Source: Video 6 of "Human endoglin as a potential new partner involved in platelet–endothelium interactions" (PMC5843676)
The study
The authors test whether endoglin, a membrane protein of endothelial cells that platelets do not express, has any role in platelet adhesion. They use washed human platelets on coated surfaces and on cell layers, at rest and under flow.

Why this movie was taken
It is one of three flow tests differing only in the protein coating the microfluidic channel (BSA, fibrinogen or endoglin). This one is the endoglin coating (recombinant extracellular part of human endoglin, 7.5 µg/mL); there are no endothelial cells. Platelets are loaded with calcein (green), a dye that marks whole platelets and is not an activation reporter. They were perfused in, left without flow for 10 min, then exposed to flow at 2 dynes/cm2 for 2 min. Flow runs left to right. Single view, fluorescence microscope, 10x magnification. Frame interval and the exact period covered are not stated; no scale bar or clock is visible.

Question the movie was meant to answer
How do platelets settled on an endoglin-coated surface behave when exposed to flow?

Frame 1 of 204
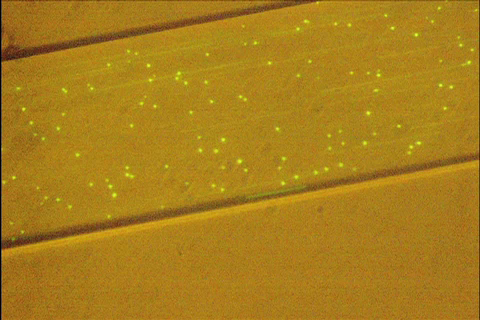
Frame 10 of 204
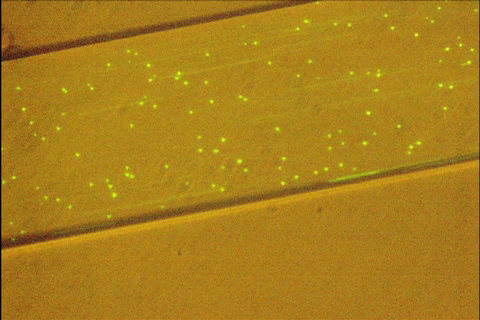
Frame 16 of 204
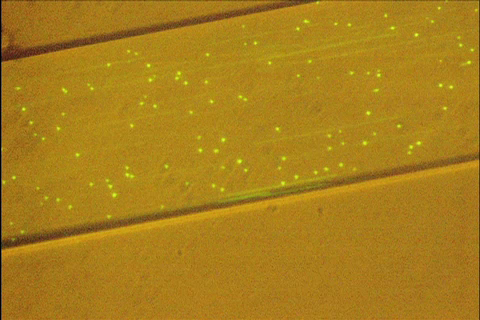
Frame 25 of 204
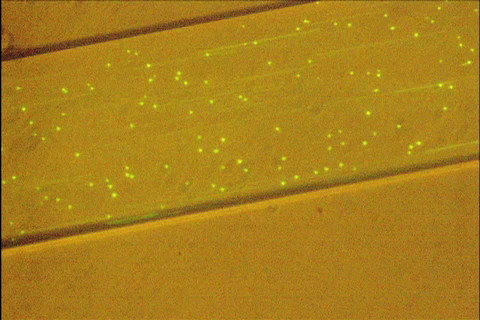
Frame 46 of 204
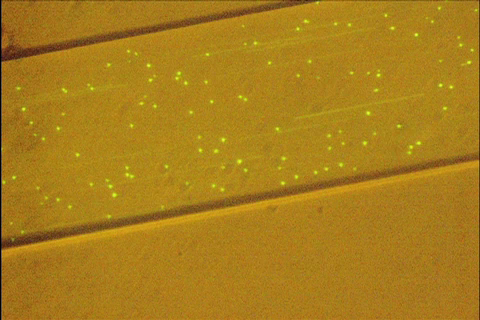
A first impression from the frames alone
The rested population has no visible loss, while passing platelets are not lastingly captured. In the frames, roughly a hundred compact platelets keep their positions and spacing from first to last, and none of the many travellers becomes a lasting new point. Adhesion is thus close to all or none: rested cells stay and passing cells do not. Weak single bonds should produce some losses, and a surface that catches cells quickly should produce some arrivals. Inference: platelets may need prolonged contact with endoglin to build several integrin bonds. Alternatives are that weak cells left before frame 1, that the settled cells are a stickier subset, or that travellers rarely touch the floor. The contrast is clear but its cause is open.

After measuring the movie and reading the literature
Stuck platelets stay, even on the control coating
In one short clip, 0 of about 109 platelets stuck to the endoglin coating were seen to leave and no passing platelet was seen to stick for good, but 0 of about 20 stuck on the BSA control left either, so the clip does not show that long contact with endoglin is needed.

The tests that the reader's explanation needs cannot be made from these files: no rest time was varied, the endoglin channel was not filmed from before flow, and contacts with the floor cannot be counted. The one relevant comparison available, BSA, went against an endoglin-specific reading.

The observation itself holds in this one clip. After removing duplicated and blended frames, 59 camera frames remain. Of about 109 compact platelets on endoglin, 0 leave and none moves by a full pixel. No passing platelet becomes a lasting spot. Nearly all real cells are bright enough for the method to catch a loss or arrival: artificial events of that brightness were recovered 40 of 40 times. It also found five losses on HUVEC with CXCL12, and a loss and a lasting arrival on fibrinogen. Looser thresholds give a stray loss and two stray gains. Very dim cells and stops of a few frames remain open.

On BSA, 0 of about 20 robust platelets leave and no sustained arrival is seen. That sample is small, still allowing about 14% loss, and has its own stray calls at the loosest setting. HUVEC without CXCL12 is similar. So the contrast does not distinguish endoglin from BSA; what does is how many platelets remain, which the paper plots (Fig. 1d).

A simpler account is survivor selection in a short recording. Flow already runs in frame 1. In the HAEC movie, whose clock starts at zero, few of 1724 resting spots still match by 12 seconds, though blur and haze inflate the apparent loss and the surface and device differ. Whether weak cells left the endoglin channel likewise is inferred. Streak speeds, with an assumed standard channel, suggest 3-20 seconds of film; zero losses of 109 then still permits more than a third over two minutes at a constant rate. Typical travellers move like cells several microns up, so few may touch the floor. Whole-blood adhesion to fibrinogen grows between 15 seconds and 5 minutes, so an empty few seconds says little about capture. Against a general rule, HUVEC with CXCL12 still loses cells during its clip.

Contact-dependent strengthening remains possible, since αIIbβ3 binds fibrin(ogen) in two steps, but is untested here. The paper reports resistance to detachment, not the missing captures, in the passages read. Streaks run right to left in all five channel movies, contrary to the legend; a mirrored or reversed export is not resolved.

Verdict: a real, ordinary pattern also seen on the control. What is new is only the count.

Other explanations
1. Prolonged contact builds several integrin-endoglin bonds (the reader's idea), about 10%. For: rested cells hold firmly; the paper shows activated, partly spread platelets on endoglin. Against: no rest-time series; 0 of about 20 lost and no sustained arrival on BSA too. Not tested.
2. The settled cells are a stickier subset, about 15%; overlaps with survivor selection. For: only some cells are retained. Against: nothing here separates it from contact time. Not tested.
3. Travellers rarely touch the floor: likely contributes (about 70%) to the missing arrivals and is part of the best reading. For: typical shift 55 px per camera frame fits cells about 5 um up. Against: height not measured; slower cells could be lower.
4. Detection or file artefact, about 3%. Against: injected and real events are found, no drift, duplicates removed. For: dim or very brief events would be missed.
5. Fibrinogen captures from flow and endoglin does not, under 10%. For: 1 lasting arrival on fibrinogen against 0 on endoglin. Against: n = 1, beside an existing cluster, different particles and speeds, playback direction uncertain.

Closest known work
Nearest: PMC5843676 (source; passages read): same experiment, same retention claim. Left as new: only the direct count within this clip (0 of about 109 lost, 0 lasting arrivals) and its match on BSA.
PMC6363663 (passages read): review repeating resistance to detachment; no kinetics.
PMC1802753 (passages read): whole blood over fibrinogen, adhesion grows from 15 s to 5 min at 50-1500 per s; differs in ligand and blood.
PMC1618384 (passages read): same style of assay down to 13 per s, scoring platelets that keep position between images 0.7 s apart; 5-fold growth from 15 s to 5 min at 13 per s; no significant adhesion on BSA. Differs in ligand and blood.
PMC5636895 (passages read): αIIbβ3 binds fibrin(ogen) in two steps, low then high affinity; not endoglin.
PMC4805714 (passages read): endoglin and mural-cell integrins; no matching flow test in those passages.
7 searches found no rest-time test on endoglin.

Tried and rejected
First pass kept interpolated frames and padded window ends, giving false gains and losses; replaced by distinct frames and interior windows. BSA point counts depend on threshold (20 at 5 frames/12 sd; 26 in the median image; 56 at 9 frames/9 sd, many noisy), so about 20 robust spots is used. HUVEC without CXCL12: 26-27 stable points, 0/0 at 9 frames/9 sd, but single stray losses or gains at other settings. HAEC loss fraction not taken as exact (blur, haze). Streak-frames not converted to platelets or to capture probability. Not tested: injection sensitivity on BSA, and whether the Fig. 1b endoglin still comes from this movie.

